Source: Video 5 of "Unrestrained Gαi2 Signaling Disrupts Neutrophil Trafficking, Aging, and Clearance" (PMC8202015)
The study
The authors use mice whose Gαi2 protein carries the G184S mutation, which blocks RGS proteins from binding Gαi2, and compare the trafficking of mutant and wild-type neutrophils in blood and tissues.

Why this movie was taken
It gives higher-magnification views of mutant cells; a companion movie shows wild type. Confocal intravital imaging of cremaster muscle venules in anaesthetised mice reconstituted with G184S bone marrow. IL-1β was injected into the scrotum to inflame the muscle and AMD3100 (a CXCR4 antagonist) intraperitoneally to mobilise neutrophils; preparation for imaging began about 90 min later. Cyan: neutrophils (anti-Gr-1). Blue: venule endothelium (anti-CD31). Four panels show separate recordings, each with its own clock starting at 0 and ending at about 18 min (top left), 17.5 min (top right), 23 min (bottom left) and 31 min (bottom right). Scale bars: 10, 13, 10 and 15 µm, same order. Yellow lines are overlays, apparently cell tracks, already drawn in full in the first frame. Stacks were routinely taken every 20–40 s.

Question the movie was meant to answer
How do individual G184S neutrophils behave in and around an inflamed venule, and where does each go over time?

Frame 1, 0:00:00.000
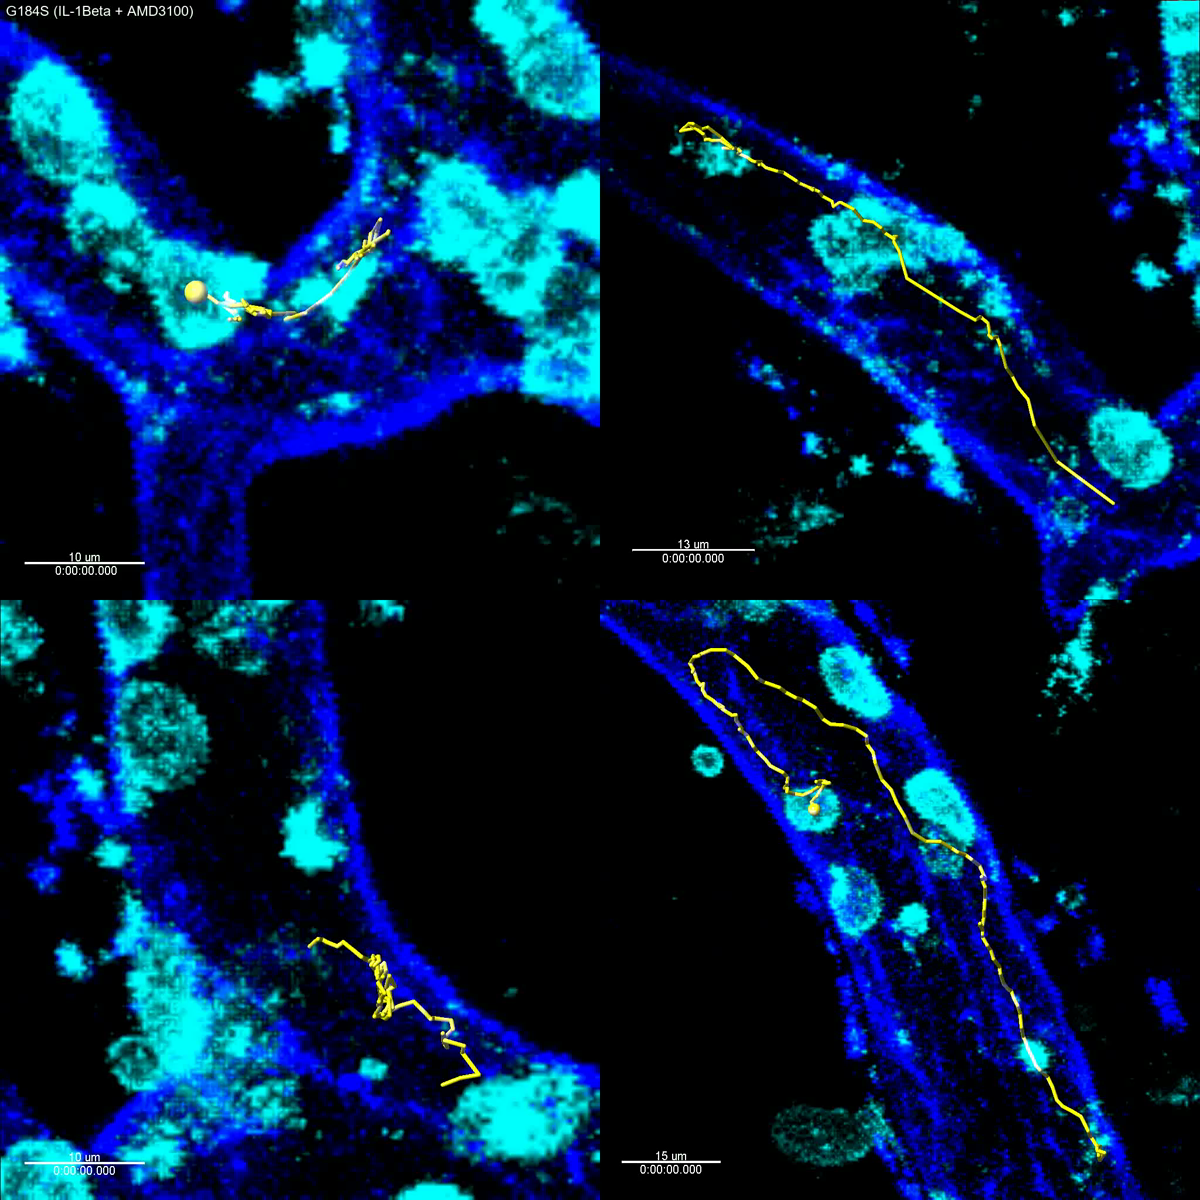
These are post-capillary venules of inflamed muscle, where CD31-marked endothelium meets Gr-1-labelled neutrophils. Normally, IL-1β-activated endothelium captures rolling neutrophils on selectins and displays chemokines. Their receptors signal through Gαi2 to activate integrins, so the cell arrests, crawls along the wall and squeezes out through the endothelium. RGS proteins speed GTP hydrolysis on Gαi2 and so end each signal; G184S prevents their binding, which should prolong signalling and could disturb arrest, steering or exit. AMD3100 adds circulating cells by loosening CXCR4-dependent retention in the marrow. The movie asks what individual mutant cells then do.

Recruitment is already well under way: mutant neutrophils occupy all four venules, many against the endothelium, so the mutation does not abolish accumulation there. Some are rounded; others are elongated along the wall or crowded together, especially at the first panel's branch point. A few Gr-1-positive bodies lie outside the CD31 boundary, possibly emigrated cells, though small ones may be fragments or cells only partly within the stack.

The pre-drawn tracks, presumably whole recorded paths, suggest long travel along the vessel in the two right-hand panels, one with a U-turn, and a tightly knotted stretch of local wandering at lower left. One frame cannot show speed, or whether any cell exits.

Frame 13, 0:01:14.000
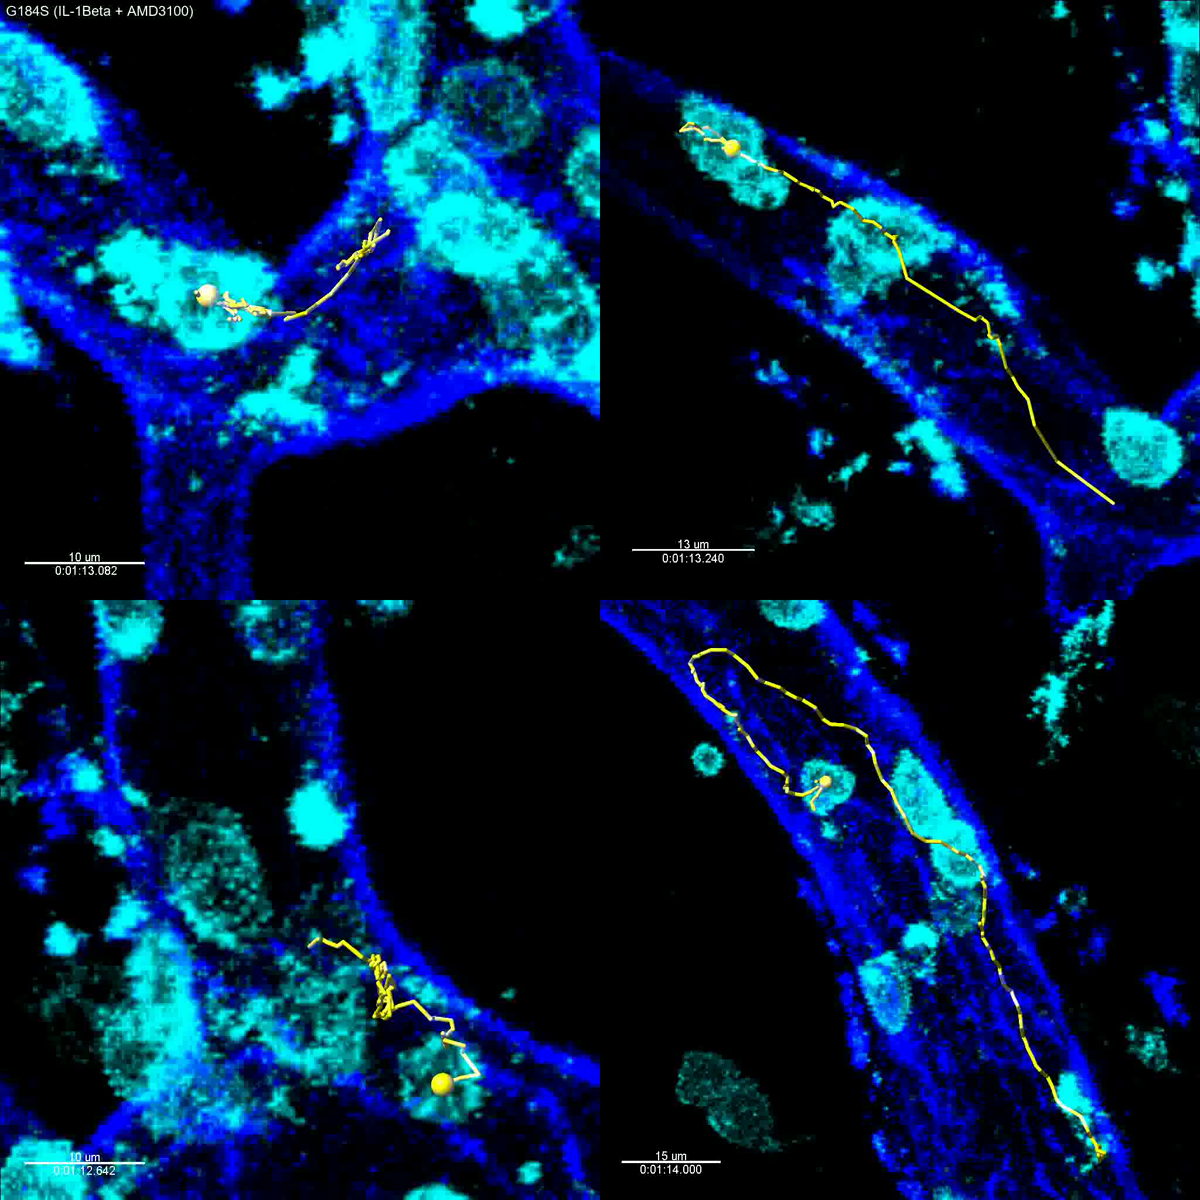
The mutant neutrophils are mostly crawling rather than rolling, so integrin-dependent adhesion and its release both seem to work, but unevenly from cell to cell. In the lower-right venule, several cells glide the same way along the wall by roughly 6–20 µm in about 74 s, while the tracked cell creeps only about 5 µm the other way, so a shared push from flow cannot explain every path. At the branch point the tracked cell barely moves, yet an irregular Gr-1-positive body beside it crosses to the opposite wall, trailing a narrow extension; it may be a crawling cell only partly within the stack.

Turnover continues: tracked cells appear at about 1 min in the upper-right and lower-left venules, probably just captured or crawling into view, and a large lower-left cell leaves early.

Outside the lower-right venule, a dim, shape-changing cell travels about 15 µm away through tissue. This strengthens the case for emigrated, motile mutant cells, though its exit was not seen.

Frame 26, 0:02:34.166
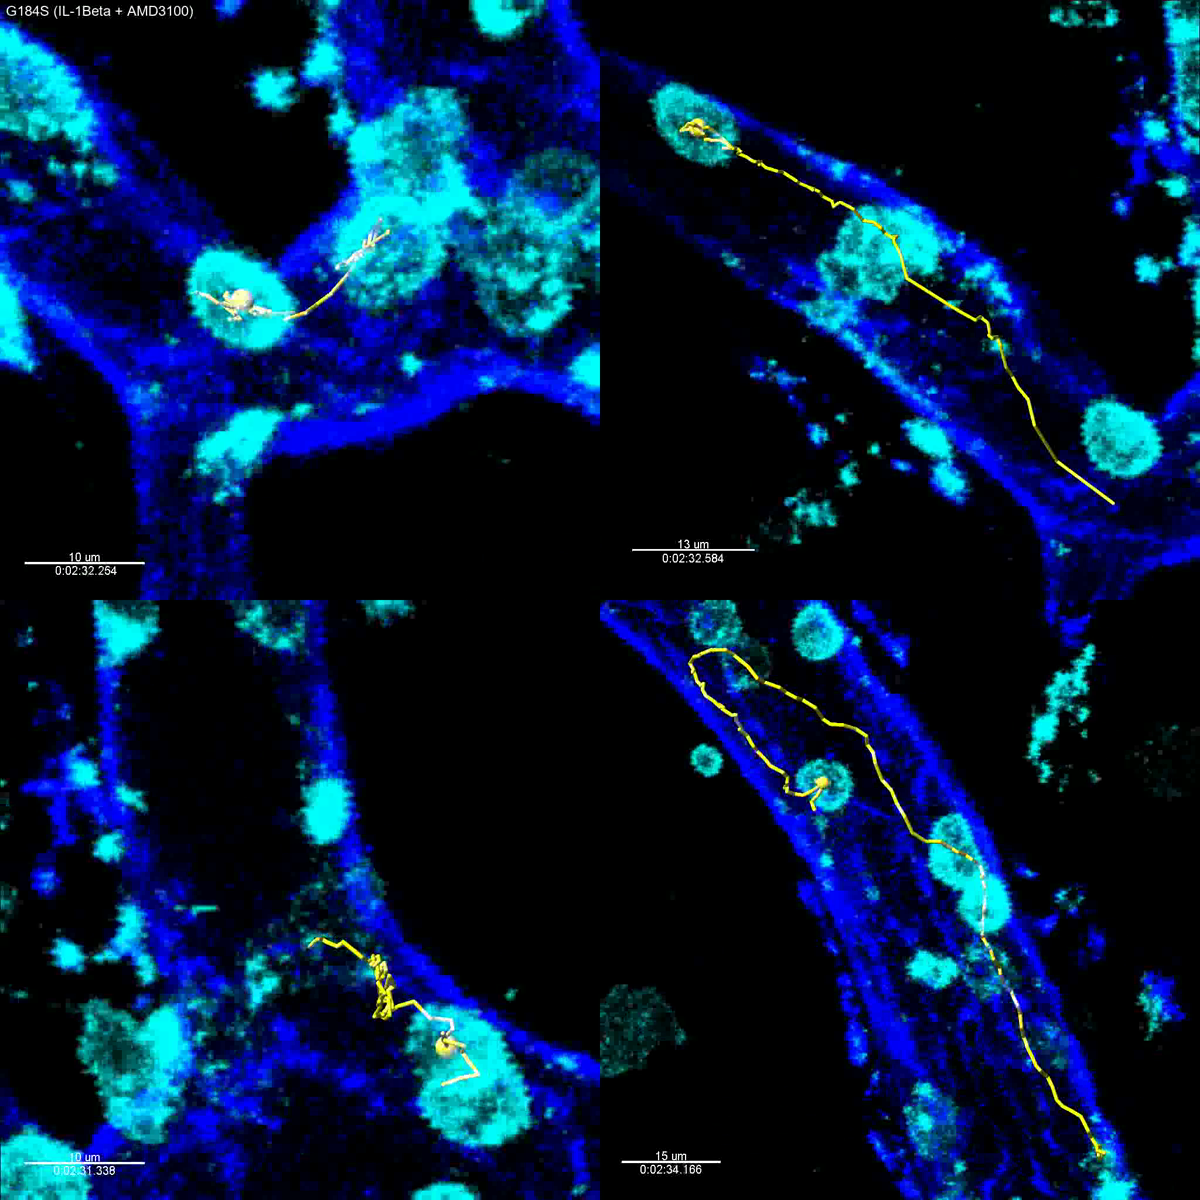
The mutant neutrophils are switching between crawling, pausing and rounding up, so adhesion is being renegotiated cell by cell. At the branch point the tracked cell loses its long extension within about 12 s and stays compact, advancing only 2–3 µm. This looks like uropod release and retraction, though an overlapping neighbour detaching would look similar. The irregular body beside it continues around the corner into the side branch, hugging the endothelium, which supports a crawling cell.

In the lower-right venule, the tracked cell has nearly stopped while others glide on by roughly 8–18 µm in 80 s, so arrest is local. Probably integrin engagement or chemokine sensing differs between cells. A round cell appears in the upper-right lumen at a single time point, suggesting brief contact without stable arrest. Dim lower-left cells also vanish, and a bright cell now overlaps the tracked one.

The extravascular cell migrates another 17 µm or so away from the venule, about 13 µm/min, so mutant Gαi2 does not prevent sustained interstitial motility.

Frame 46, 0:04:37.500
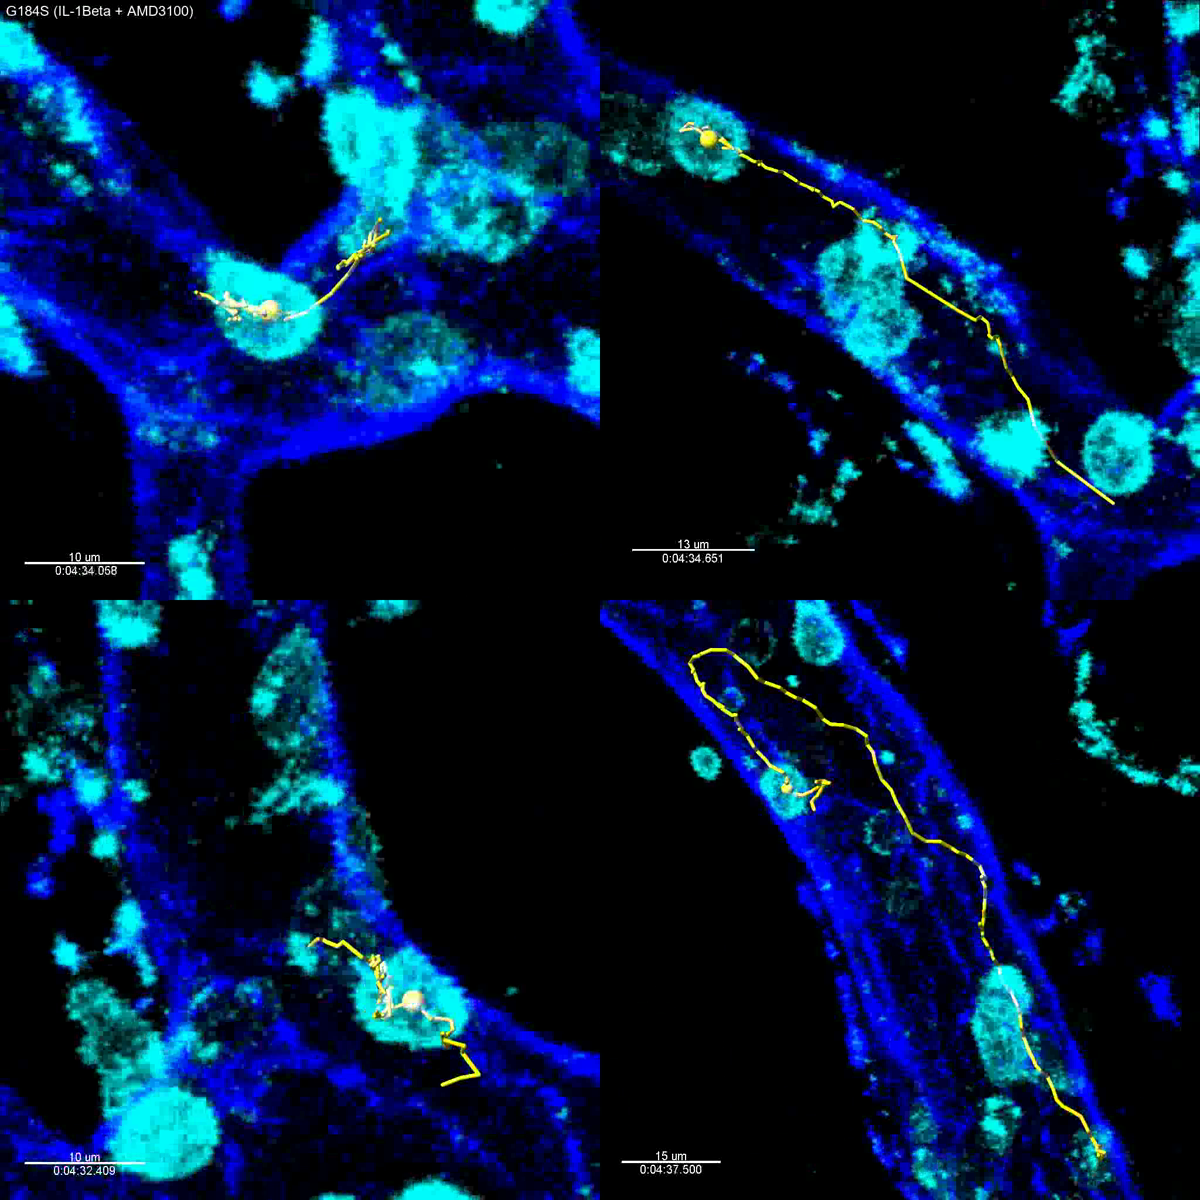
Captured mutant neutrophils are holding their adhesions but reaching very different speeds within the same vessels, so arrest and locomotion are probably set cell by cell. In the lower-right venule, a two-lobed body glides about 25 µm along the wall in 2 min as one elongated unit, suggesting a single polarised cell or a tightly joined pair. The tracked cell covers only about 5 µm, moving across to the opposite endothelium. In the upper-right venule, a bright cell appears at about 3.5 min and, unlike the earlier transient visitor, keeps its hold: it creeps about 4 µm away from a rounded neighbour over the next minute. Some mutant cells therefore convert a first contact into stable, crawling adhesion.

At lower left, the overlapping neighbour separates and leaves, while the tracked cell stays along the endothelium and creeps about 5 µm. The branch-point crawler continues roughly 10 µm down the side branch.

In the tissue, the migrating cell leaves the field, while another Gr-1-positive body stretches into a thin arc, possibly following a matrix path.

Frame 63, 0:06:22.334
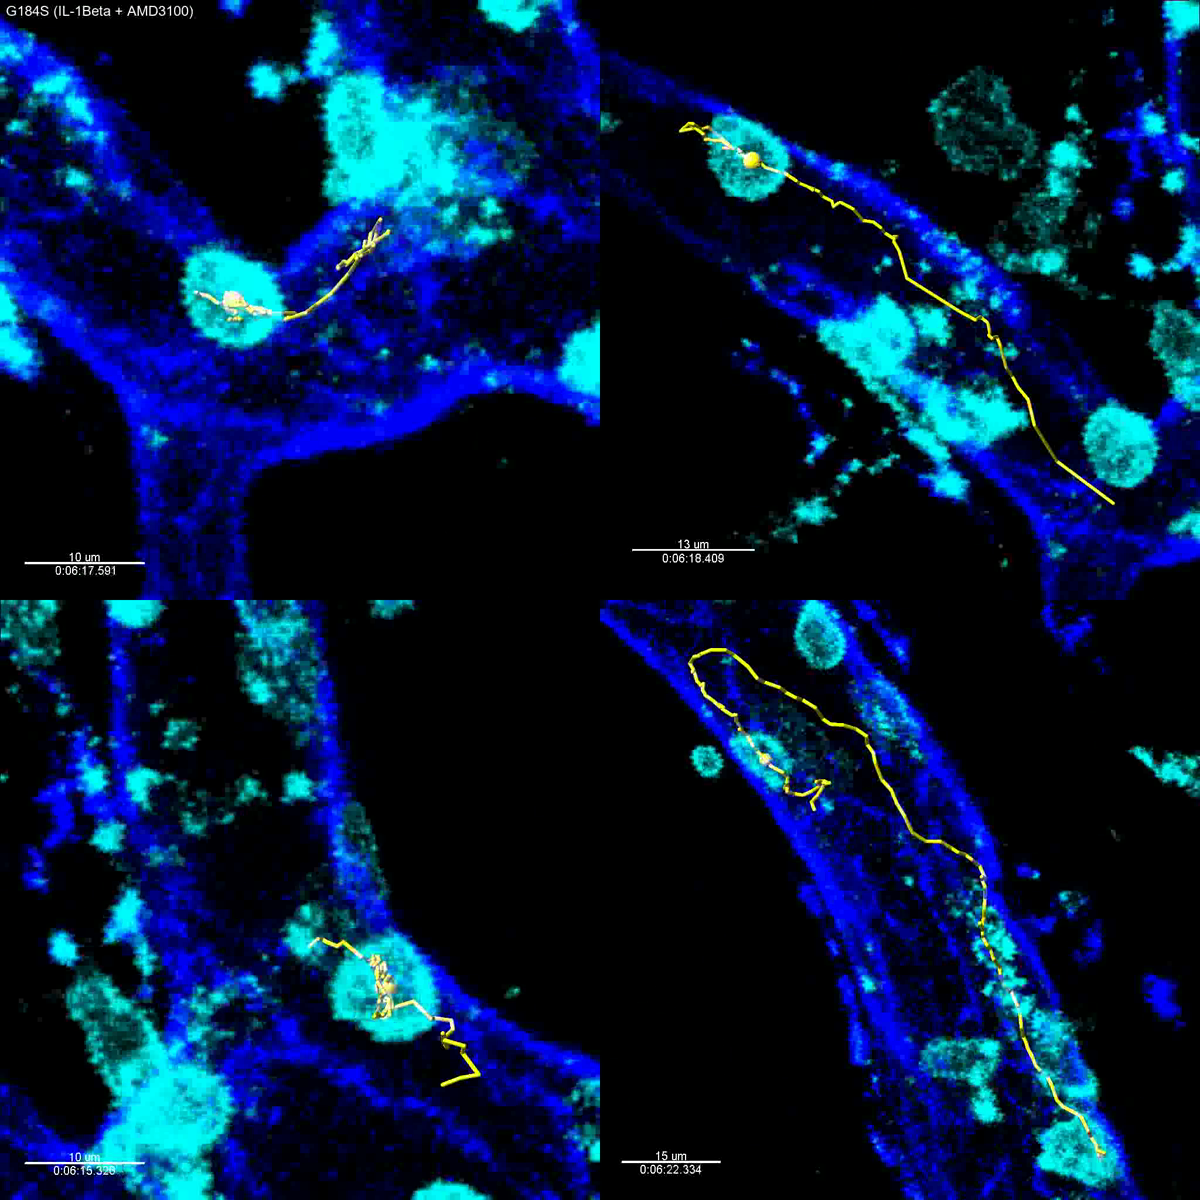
In the upper-right venule, two mutant neutrophils shift from crawling to firm spreading on one stretch of endothelium. The two-lobed cell draws across the lumen over about 50 s, sends a pointed protrusion to the wall and flattens on it, while its neighbour moves up beside it. This is probably a search for, or the start of, an exit site, but neither cell body has crossed the CD31 boundary. Outside, a dim Gr-1-positive cell travels at roughly 11 µm/min toward this venule, so interstitial motility is not always outward.

In the lower-right venule, the two-lobed body resolves into separate cells, favouring the pair suggested earlier. A stretched, broken Gr-1 signal sweeps along the wall, likely a faster-moving cell smeared during stack acquisition. The tracked cell creeps about 5 µm the opposite way, consistent with active crawling against whatever carries the others.

Both left-panel tracked cells shift only 2–3 µm, staying adherent, while the arc-shaped tissue cell shortens as it nears the field edge.

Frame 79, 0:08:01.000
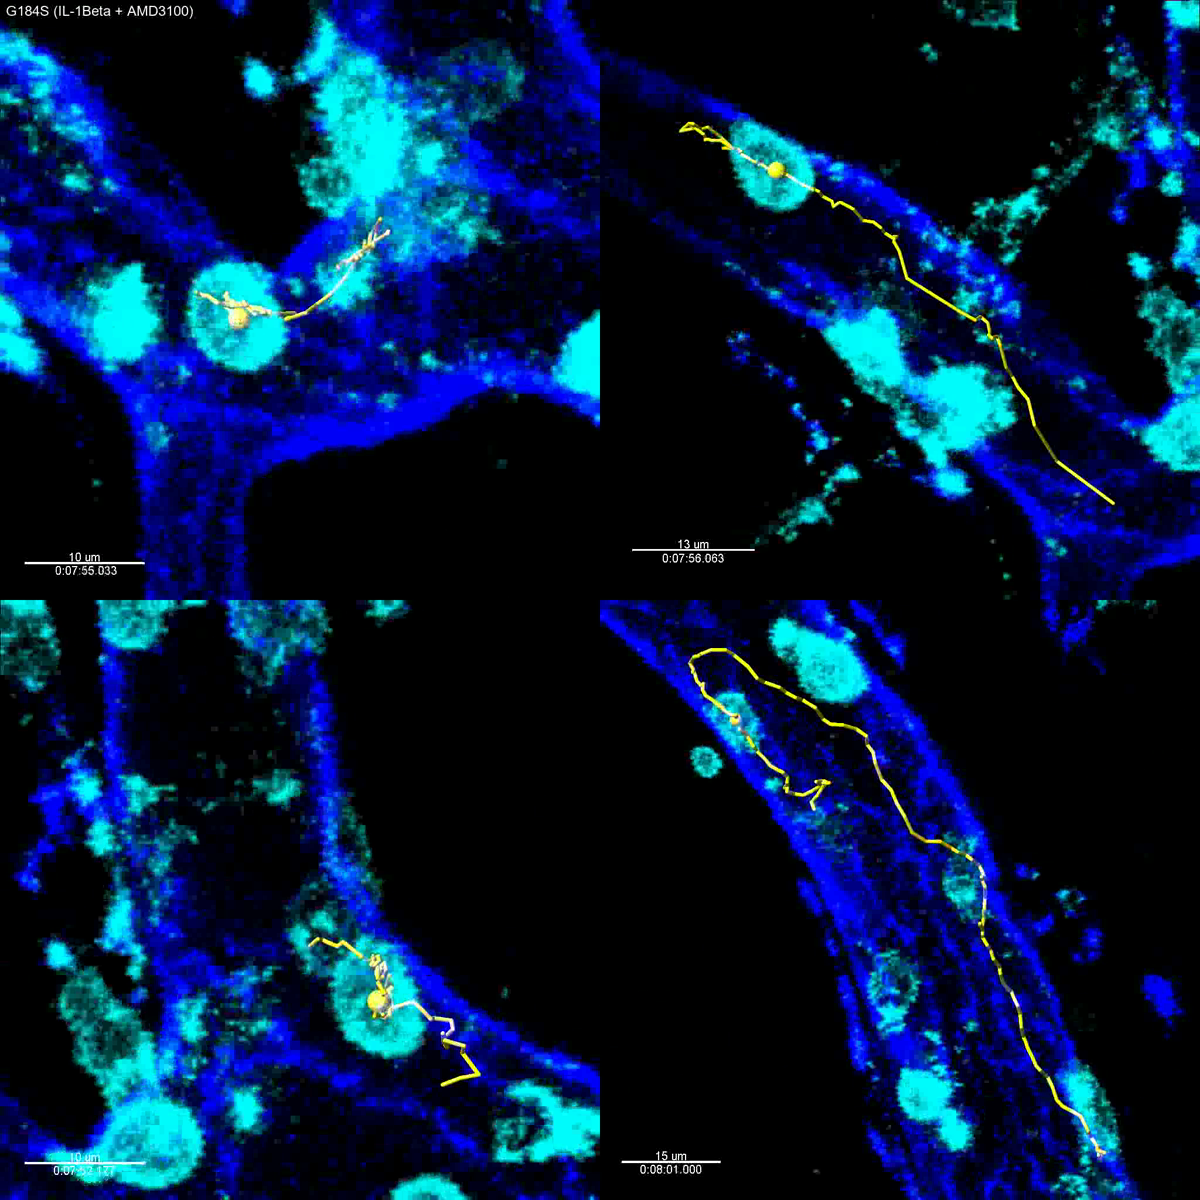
The spread mutant neutrophils in the upper-right venule are not progressing to visible exit. The flattened one stays narrow against the wall, while its neighbour draws a thin luminal extension back into a ragged, compact body, both still mainly on the luminal side. This weakens my suggestion of an exit starting; probing or shape cycling without penetration fits better. A rounded cell farther along shifts some 5–6 µm to the opposite endothelium in just over a minute, about half of that between two successive stacks, consistent with quick release and recapture.

At the branch point, a newcomer touches the barely moving tracked cell, then separates. From about 7:00 a small rounded lobe bulges from the nearby crowd toward the CD31-free tissue between the branches, possibly the first sign of an exit site there.

In the lower-right venule, the tracked cell speeds up to roughly 4–5 µm/min along the wall, so its near-stop was a reversible pause. A pair of outlines appears mid-lumen at about 7:30 and is gone by the next stack, some 12 s later, while another cell joins one upstream or downstream of it and stays.

The dim tissue cell has turned away from its venule and nears the field edge, so its approach was not sustained.

